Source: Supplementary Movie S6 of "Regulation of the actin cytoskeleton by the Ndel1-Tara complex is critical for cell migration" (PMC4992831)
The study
The authors ask what two proteins, Tara (TRIOBP-1, known to bind F-actin) and Ndel1, do in the actin cytoskeleton and movement of cultured human SH-SY5Y cells. They overexpress or deplete each protein and follow filopodia, defined in their fixed-cell measurements as thin (<1 µm wide) F-actin-positive protrusions extending at least 0.75 µm from the leading edge.

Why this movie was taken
It is the Tara-knockdown condition (shRNA against human Tara) in a series of live recordings that also includes control, Ndel1-knockdown and rescue cells. F-actin is reported by RFP-UtrCH, the actin-binding domain of utrophin fused to RFP; brighter means more probe signal. The movie is a single greyscale panel, presumably this RFP channel. Spinning disc confocal, one frame every 10 s for 20 min (121 frames). No clock, label or scale bar is visible in the first and last frames; pixel size is not stated.

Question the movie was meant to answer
How does F-actin at the cell edge, including any filopodia, behave over 20 min in cells depleted of Tara?

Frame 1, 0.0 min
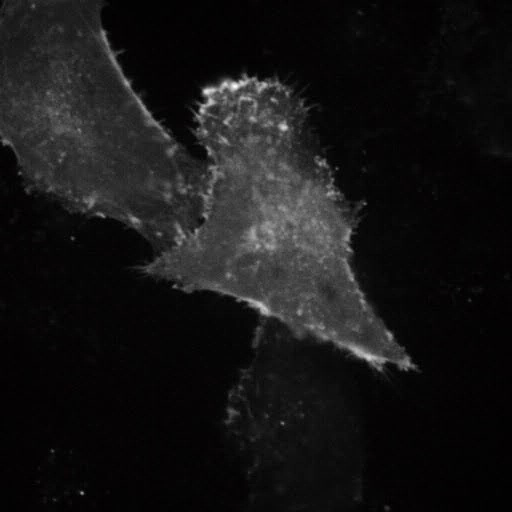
These SH-SY5Y neuroblastoma cells shape their edges with actin. In migrating cells generally, Arp2/3-branched networks push out lamellipodia and ruffles, formins and Ena/VASP elongate fascin-bundled filaments into filopodia, and myosin II tensions the non-protruding sides. Tara binds and stabilises F-actin in other work; here it has been depleted by shRNA, and RFP-UtrCH reports where filaments remain, to test whether the edge can still build and sustain filopodia.

At the start, the central cell is polarised. Its broad lobe carries the strongest F-actin, in a dense rim with short bars and curved ridges just behind it, which are probably dorsal ruffles or folds of a lamellipodium, making this the likely leading end. Fine, short spikes project from this rim, from the two pointed corners and from parts of the flanks, so filopodia-like protrusions are not abolished, assuming this cell is well depleted. The long edge between the corners has a continuous F-actin band and bows little, as expected of a cortical bundle under tension. The neighbour touching it has a similar smooth, concave edge with only sparse spikes, while the cell below is dim, probably from low probe expression. One frame cannot show whether the spikes are growing, retracting or stable, nor whether they are fewer than in controls.

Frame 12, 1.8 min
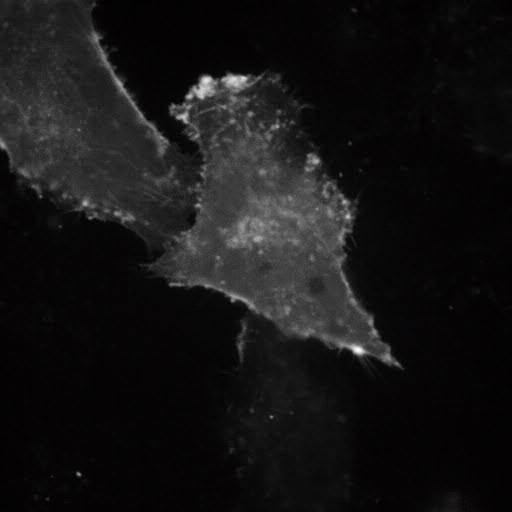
The central cell concentrates its protrusive activity on one shoulder of the leading lobe, the side nearest its neighbour. Within about 20 s, F-actin thickens there into a dense band. By 1.0 min the band has spread down the neighbour-facing flank, and it then bulges outward as a convoluted, folded ruffle, while the opposite shoulder grows dimmer but keeps fine spikes. This is probably local Rac-Arp2/3-driven branched assembly, with the sheet lifting and folding where it adheres poorly. Folded membrane stacked in the optical section would add to the brightness. Thin straight bars appear behind the ruffle by 1.5-1.8 min, and could be ruffle creases or newly bundled filaments.

The far flank gathers its puncta into a compact, lasting F-actin cluster, probably a small ruffle. Near the trailing tip a bright focus builds in the cortical band, with fine fibres beyond it that could be filopodia or retraction fibres. Tara-depleted edges therefore still remodel actin quickly, with the change here mainly ruffling; whether filopodia are altered needs the control.

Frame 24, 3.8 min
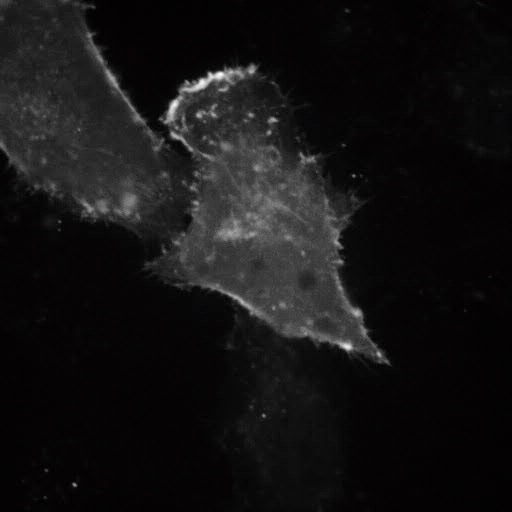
The central cell resolves its folded ruffle into a flatter, rounded lamellipodium, but only after more than one round of folding. The neighbour-facing shoulder sharpens into a thin rim at 2.5 min, crumples again by 2.8 min, then becomes wavy and double-edged, and by 3.8 min forms a smooth, F-actin-rich arc. Behind it lies a dim zone with scattered F-actin clusters. This pattern fits branched assembly confined to the rim with fast filament turnover behind, and improved adhesion probably lets the sheet lie flat. The curved line inside the arc may be a ruffle folding back or an actin arc. The bars noted earlier are gone by about 2.5 min, so creases are likelier than lasting bundles.

On the far flank, the compact F-actin cluster nearest the lobe persists, while a separate looped ruffle further back, beside the cell body, unrolls between 2.3 and 3.8 min into a faint fan tipped with spikes. The opposite shoulder also keeps fine, filopodia-like spikes. The cell body advances slightly toward the lobe and the trailing tip shortens a little, beyond the field drift, consistent with slow forward movement despite Tara depletion.

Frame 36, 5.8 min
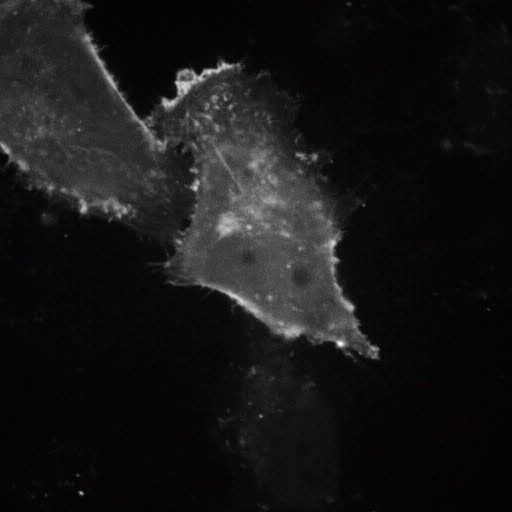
The central cell's lobe meets its neighbour and redistributes its actin. The smooth arc breaks up by 4.2 min as the shoulder pushes toward the neighbour's edge, and by 4.5-4.8 min the two edges appear to touch. F-actin then fades from the rim at the meeting point, leaving a dim sheet by 5.8 min. The still-free edge keeps a dense rim, which folds into a small loop. This fits local shutdown of branched assembly on contact, although one sheet sliding over or under the other is also possible.

From about 4.8 min, a straight F-actin bundle becomes distinct from the contact side into the cell body. It outlasts the short bars behind the rim, so it is probably a contractile, stress-fibre-like cable, perhaps loaded by new adhesion. Tara depletion therefore does not prevent a bundle lasting at least a minute here. The F-actin puncta on the lobe side of the nucleus draw into one compact patch as the nucleus becomes better outlined, so a slow rise of the optical section may contribute. The trailing tip blunts and shortens slightly, while the far-flank fan thins to a few faint spikes. Fine spikes still come and go along the free rim.

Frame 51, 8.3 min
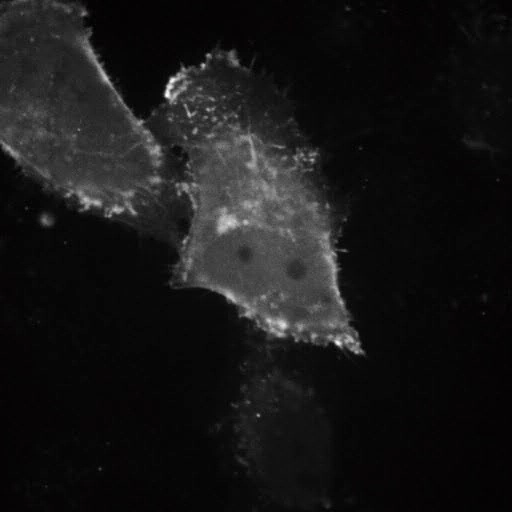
The central cell narrows its strongest F-actin assembly to one shoulder, then reopens it. The dense free rim gathers into a compact ruffle by 6.7-7.0 min, which stretches and folds before loosening into an open loop at 8.3 min, when F-actin also rises at the lobe tip. This suggests the zone of branched assembly shifts along the edge within minutes. Short bars and clusters behind the rim keep rearranging, consistent with rapid turnover. The dim sheet inches forward and bears fine spikes, so short filopodia-like protrusions continue.

The straight bundle shortens and fades from about 6.3 min and is only a faint trace by 8.0, so it lasted two to three minutes. Another bundle then appears at the lobe's base with finer strands beside it, probably newly assembled or newly brought into focus.

At the rear, the neighbour-side corner draws in toward the nucleus and loses most of its spikes, unless its thin sheet has partly dropped out of focus. The cortical band beside it breaks into clusters, probably local ruffling or a crumpling cortex. The trailing tip shortens and the nucleus shifts slightly toward the lobe, supporting slow forward movement.

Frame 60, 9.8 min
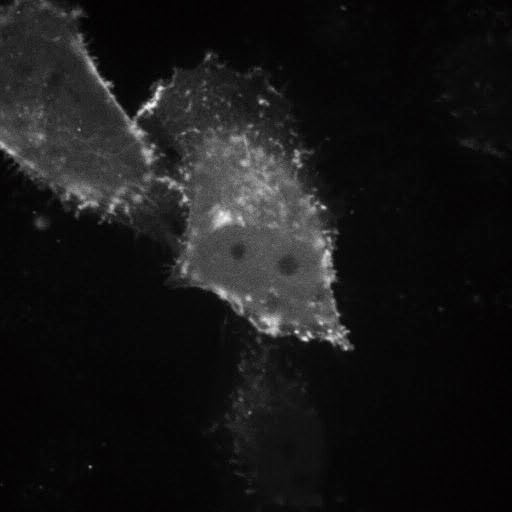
The central cell pushes its shoulder sideways toward its neighbour, with little forward gain at the lobe tip. By 8.7 min the F-actin arc extends along the dim sheet, and by 8.8-9.0 min it forms a dense, nearly straight rim ending at or beside the neighbour's edge. A second bright stretch appears at the lobe tip, then mostly fades by 9.3-9.5 min, while the shoulder rim crumples by 9.7 and thins again by 9.8. This fits another short cycle of branched assembly and folding. Because the rim rebuilds right up to the contact, any shutdown there is local or temporary, so the earlier idea of contact inhibition is weakened.

The lobe now holds only about a third of the dense F-actin it had in the first two minutes. Diffuse nuclear probe signal has not fallen, so this is not simple bleaching; less assembly or a rising optical section could explain it. The short bars behind the rim become sparser and the base bundle fades. Long spikes fan out at the lobe tip at 8.7 min and are gone 10 s later, so these filopodia-like protrusions are brief or swing out of the section. Whether they are shorter-lived than normal needs the control.

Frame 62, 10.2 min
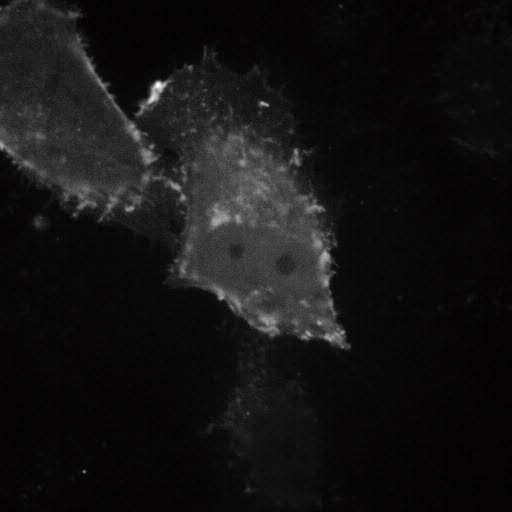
The central cell again collapses its shoulder rim into a ruffle while thin spikes appear at its lobe tip. The rim, thin and angular at 9.8 min, becomes looped by 10.0 and gathers into a short, dense F-actin mass by 10.2. Its end no longer clearly meets the neighbour's edge. The sheet has probably lost its hold there and folded back, stacking existing filaments as well as perhaps adding new ones. All the cells dim together at 10.2, probably through focus or illumination, so the ruffle's brightening against that trend is real, but fading elsewhere should not be read as disassembly.

At the lobe tip, a compact F-actin cluster gives way within 10 s to fine, straight, filopodia-like spikes that remain at 10.2. They may have grown from the cluster or swung into focus. Either way, this Tara-depleted edge still carries spikes beside an active ruffle. A short F-actin bar behind the opposite shoulder also persists, while the cell body barely moves.

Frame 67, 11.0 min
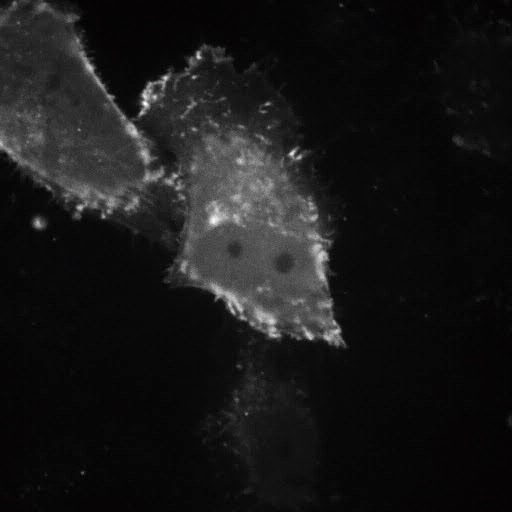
The central cell spreads protrusive activity from the compact shoulder ruffle across to its lobe tip. The shoulder mass loosens by 10.5 min, tightens into a short band at 10.7, then opens into a looped, folded F-actin edge by 11.0, another round of folding rather than a lasting collapse. At the lobe tip, the fine spikes shorten or become less distinct by 10.5, and a scalloped F-actin rim has built there by 11.0, reaching about as far out as the spikes had. Branched assembly has probably filled the sheet in between and around them, though they may also have retracted beneath a new ruffle. Either way, these filopodia-like protrusions last only tens of seconds as distinct spikes.

Behind the rim, scattered puncta give way to short, curved bars, probably creases or microridges, although sharper focus could help reveal them. The far-flank cluster resolves into paired short bars with faint spikes. The rear cortex stays clustered, and the nucleus barely moves, so remodelling here outpaces net migration.

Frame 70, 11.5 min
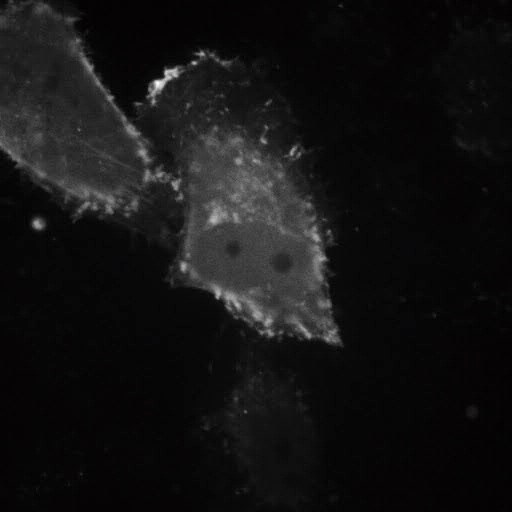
The central cell folds its leading edge back at the shoulder. The looped ruffle flattens into a dense, nearly straight F-actin band by 11.2 min, then thickens and doubles by 11.3 and shortens into a compact mass by 11.5. Its lower end withdraws from beside the neighbour, leaving a dim sheet corner with short spikes. Probably the ruffle moves rearward over a sheet that stays attached, the spikes being filopodia or retraction fibres. At the lobe tip, the scalloped rim narrows to a thin line bearing fine spikes and sits slightly further back, so that ruffle lasted under a minute.

Bars behind the rim fade, but the whole field dims by 11.5 and focus probably shifts, so disassembly is not certain. Meanwhile, straight fibres become clearer inside the neighbour and a faint strand shows in the central cell's body, perhaps basal stress fibres brought into focus. The nucleus barely moves, so this edge turnover again yields no net advance.

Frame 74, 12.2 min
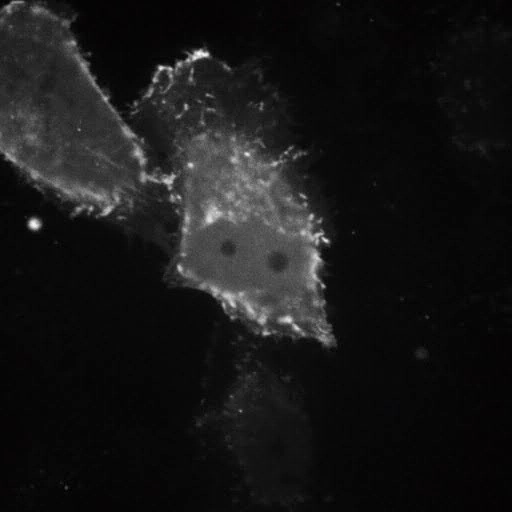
The central cell unpacks its shoulder ruffle and moves its densest F-actin to the lobe tip. The compact mass splits by 11.8 min, with one part reaching toward the sheet corner, and by 12.2 it has opened into a thin, looped edge with short spikes at the corner. A dense tip cluster forms by 11.8 and persists. Branched assembly has probably shifted along the rim, while unfolding thins the stacked actin at the shoulder.

Behind the rim, short bars multiply and branch. A straight strand visible at 12.0 is gone 10 s later, so it was a fleeting crease or bundle, or it passed out of focus.

On the far flank, the small F-actin loop of 11.7 draws out into slender, roughly parallel strands by 12.0, beaded by 12.2. These may be elongating filopodia or a ruffle unrolling into edge-on folds. Short spikes also sharpen beside the nucleus. Tara-depleted edges thus still form thin F-actin protrusions away from the lobe, while the nucleus hardly moves beyond field drift.

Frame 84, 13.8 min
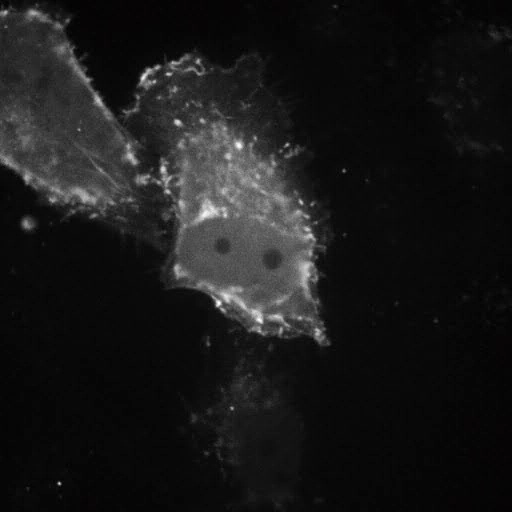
The central cell rebuilds its shoulder rim and pushes it modestly outward. The looped ruffle merges into a dense F-actin band by 12.7 min and thickens by 13.0. It stretches into a thin, smooth arc by 13.3-13.5, losing about half its dense F-actin, then doubles into an outer rim and an inner line and breaks into loops by 13.8. This probably marks another pulse of branched assembly and unfolding, lasting about a minute, with part of the sheet then folding back and little gain at the lobe tip. The opposite shoulder's dim sheet gains a faint, scalloped rim with fine spikes, so weaker assembly probably continues there.

Behind the rim, bars give way to puncta, and bright foci stand out at the lobe's base by 13.8; these could be actin patches or dorsal folds. The far-flank strands shorten and break into short bars, so they did not mature into stable filopodia. The rear cortex opens into looped folds, and the F-actin bridge toward the neighbour partly breaks up. Straight fibres sharpen in the neighbour, although a focus shift may contribute. The nucleus creeps toward the lobe only slightly beyond the field drift.

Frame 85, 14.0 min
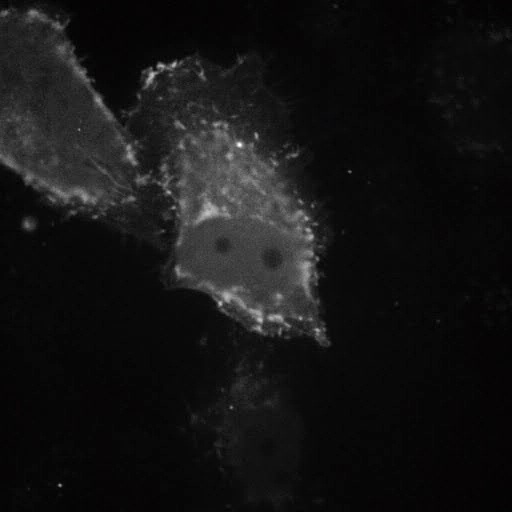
The central cell keeps loosening its leading rim, but little else clearly changes in this short interval. At the neighbour-facing shoulder, the looped F-actin rim breaks into a short, dense patch with fainter strands toward the lobe tip. The scalloped rim of the opposite shoulder fades to a few short, spike-like pieces. The sheet's outline is nearly unchanged. The whole field dims, including the diffuse nuclear signal, which is probably mostly unbound probe, so a focus or illumination change accounts for part of the fading, and 10 s is too short to tell whether assembly at the rim has ended.

At the lobe's base, one focus becomes a short bar while another stays compact, so these foci differ in stability; the bar may be a tilting dorsal fold. Behind the nucleus, a curved line disappears and a small spot stands out, perhaps because the optical section moved. A wedge-shaped patch against the nucleus, the rear cortical clusters and the far-flank spikes persist, and the nucleus stays put.

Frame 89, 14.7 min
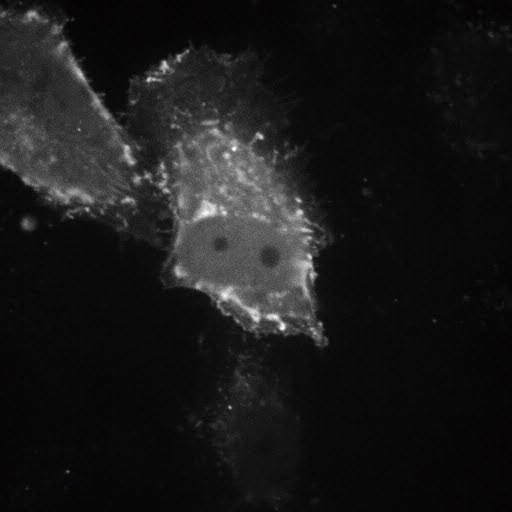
The central cell fires another brief round of actin remodelling at its shoulder. F-actin condenses there into a dense, curved band by 14.2-14.3 min, straightens by 14.5 and breaks into clumps along a dim sheet by 14.7. The sheet gains little ground, so this is probably another short burst of branched assembly with folding.

Along the far flank beside the nucleus, F-actin resolves into a row of short bars lying across the edge from 14.2 min, and by 14.7 a few fine, curved strands reach beyond it. These are filopodia-like, although retraction fibres or edge-on folds remain possible. Thin protrusions thus still form on Tara-depleted flanks.

The rear cortex gathers its clusters into a thicker inner band, with a thin, scalloped edge outside, suggesting a loose membrane fold. Curved strands emerge at the lobe's base at 14.7, but the diffuse signal also rises, so focus or illumination may contribute. The nucleus hardly moves.

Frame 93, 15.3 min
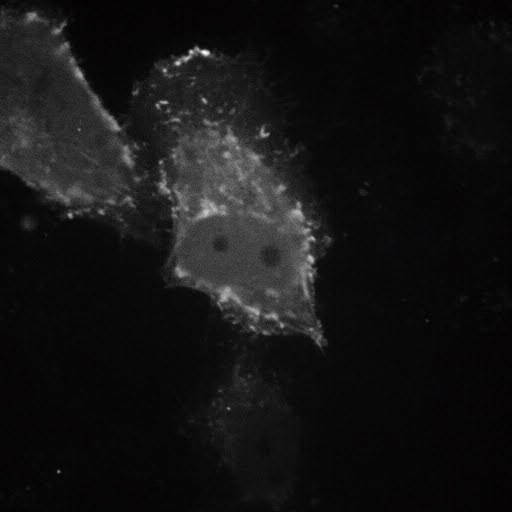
The central cell moves its densest F-actin from the shoulder to the lobe tip again, another shift in where the rim assembles rather than an advance. The shoulder clumps smooth into a thin arc by 15.0 min, with a few fine, filopodia-like spikes at its neighbour-facing corner. By 15.3 the spikes are largely gone, that corner has rounded off, and a bright rim caps the tip. Short bars and puncta multiply behind the rim even as the field dims at 15.3, so they are probably folds or actin patches forming as the sheet relaxes.

At the lobe's base on the far side, a small focus swells by 15.0 and opens into a V by 15.2, more like an unfolding ruffle than a fixed adhesion. Along the far flank, the crosswise bars shorten into knobs and the strands beyond them fade, so most of these thin protrusions again lasted under a minute. The trailing tip narrows to a fine point, perhaps a retraction fibre, while the nucleus stays put.

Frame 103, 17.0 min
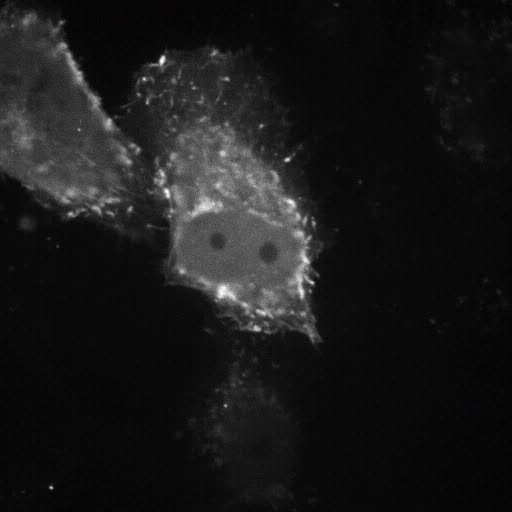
The central cell sends another wave of actin assembly around its lobe, this time from the tip back to the neighbour-facing shoulder. The tip's F-actin rim turns lumpy by 15.8 min, extends into an arc over the shoulder by 16.2 and concentrates there by 16.5-16.7 as the shoulder bulges outward. By 17.0 it has broken into loops and one dense focus, leaving a thin strand pointing at the neighbour's edge. This fits a laterally travelling zone of branched assembly followed by rapid disassembly; the strand could be a filopodium or a retraction fibre left as the rim withdrew.

The V-shaped focus at the lobe's base shrinks to a faint spot, supporting a transient fold over a stable adhesion. Nearby, a short, dense spike appears by 17.0, and knobs beside the nucleus sharpen into outward-pointing, filopodia-like spikes. Tara-depleted flanks therefore keep starting thin protrusions. F-actin patches against the nucleus persist, and the nucleus barely moves.

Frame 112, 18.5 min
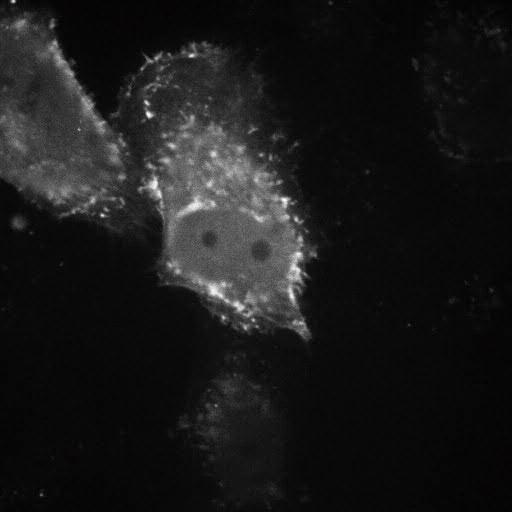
The central cell starts another assembly wave at its shoulder, and this time it builds a new edge ahead of the old ruffle. The dense focus stretches into a thick F-actin band by 17.5 min, then extends along the lobe tip and toward the neighbour by 18.0. By 18.3-18.5 the actin has separated into a thin outer rim bearing fine spikes and an inner curved line ending in a dense knot. Renewed branched assembly has probably pushed the sheet modestly outward while the older ruffle moves rearward or is left behind. The spikes show that filopodia-like protrusions can coexist with this rim in a Tara-depleted cell.

Puncta between rim and cell body thin out, consistent with turnover, although coarser spots in the body suggest a focus shift. The dense spike at the lobe's base vanishes within 20 s, while spikes beside the nucleus persist as a changing row. The rear cortical clusters align into a straighter band, perhaps as tension returns. The nucleus shows little movement beyond field drift.

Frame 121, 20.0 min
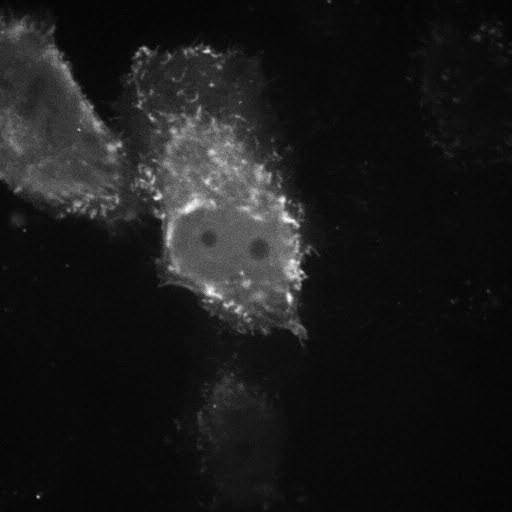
The central cell ends the movie by dismantling its old ruffle and then folding the new edge. The inner curved line and its knot shrink to a small crescent by 19.0 min and to a short bar, then a spot, by 19.3, as expected of an abandoned ruffle disassembling. Meanwhile the outer rim concentrates F-actin into beads at the tip and shoulder by 19.5, then crumples by 20.0 into a ragged, inward-set edge, leaving a dim sheet beside it. This probably reflects another short assembly burst followed by lost adhesion and folding.

Short bars line up where the lobe meets the cell body by 19.5 and break up by 20.0, so they are likelier transient folds than stable bundles. Beside the nucleus, a spike reaches out from the far flank by 19.2-19.3 and is bent but still there at 20.0. The neighbour-facing flank cluster loosens into loops, and F-actin strengthens along the adjacent nuclear border.

Over 20 min, this Tara-depleted cell keeps ruffling and making filopodia-like spikes, most of them brief, while nucleus and lobe together creep forward by about a tenth of the cell's starting length beyond the drift shared by the other cells. Whether spike number or lifetime is altered requires the control and rescue cells.

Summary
This SH-SY5Y cell spends most of its visible actin activity remodelling a broad lobe, while it creeps slowly forward. At 0.0 min UtrCH marks a spiky, F-actin-rich lobe, two drawn-out rear corners and a smooth rear cortical band, as expected of a polarised cell under tension. At the lobe, F-actin condenses, folds into ruffles, flattens and disperses in irregular bursts of up to about a minute, without a fixed period (for example 1.0-1.8, 2.5-3.8, 12.7-13.8 and 17.5-18.5 min). The densest zone moves between the neighbour-facing shoulder and the tip, probably as branched assembly shifts along the rim.

Three slow changes underlie these bursts. Relative to the drift shared by three other cells, nucleus and lobe advance together by about a tenth of the cell's starting length; without fixed marks on the substrate this is approximate. Both rear corners draw in, the neighbour-side corner mostly by 8.3 min, and the rear cortex becomes clustered. Dense lobe F-actin falls to about a third of its starting level by 8-10 min and to less than a fifth by the end, although diffuse nuclear signal does not fall, so bleaching is not the cause. The optical section probably rises too, since the nucleus becomes sharply outlined and the other cells also lose thin margins.

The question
The movie answers the question partly. In this cell, presumed depleted of Tara, edge F-actin is restless. Ruffles build and collapse at the lobe (1.8, 8.3, 11.5, 17.0, 18.5 min), and fine, filopodia-like spikes recur on lobe and flanks (0.0, 8.7, 10.0-10.2, 14.7, 18.3-18.5, 19.3 min). Many lobe spikes stay distinct for only tens of seconds, while the row beside the nucleus lasts longer but keeps changing. Depletion, if complete, thus abolishes neither ruffling nor thin protrusions. Beside one control cell and one rescue cell from the companion recordings, a rough count gives about a quarter to nearly a half fewer spikes per length of edge here, depending on the brightness cut-off, with similar lengths. One cell per condition cannot establish an effect of Tara. There is no scale for the 0.75 µm criterion, and some spikes could be retraction fibres or edge-on folds.

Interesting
1. The cell draws in its rear corners while its dense lobe F-actin dwindles (0.0, 8.3, 20.0 min). Tara is reported to protect F-actin from depolymerising (PMC7663296), but the control and rescue cells also shrink in outline over 20 min, and the rescue cell also loses about half its dense F-actin. Light damage or focus drift is therefore as likely as Tara loss. Image paxillin and myosin II with z-stacks in all three conditions, at lower light dose.

2. F-actin puncta beside the lobe-facing side of the nucleus are present from the start, draw into a compact patch by about 5-6 min and become an arc along the neighbour-facing border by 20.0. They could be Golgi- or centrosome-associated actin, or cortex brought into the section. My confidence is moderate for the change and low for its identity. Z-stacks with Golgi, centrosome and nuclear-envelope markers would test it.

3. The lobe's assembly zone moves laterally, returning often to the shoulder near the neighbour. This could be an excitable Rac-Arp2/3 system biased by contact. I am moderately sure of the movement, unsure of the bias. Compare isolated cells, kymographs around the rim, a Rac sensor and Arp2/3 inhibition.

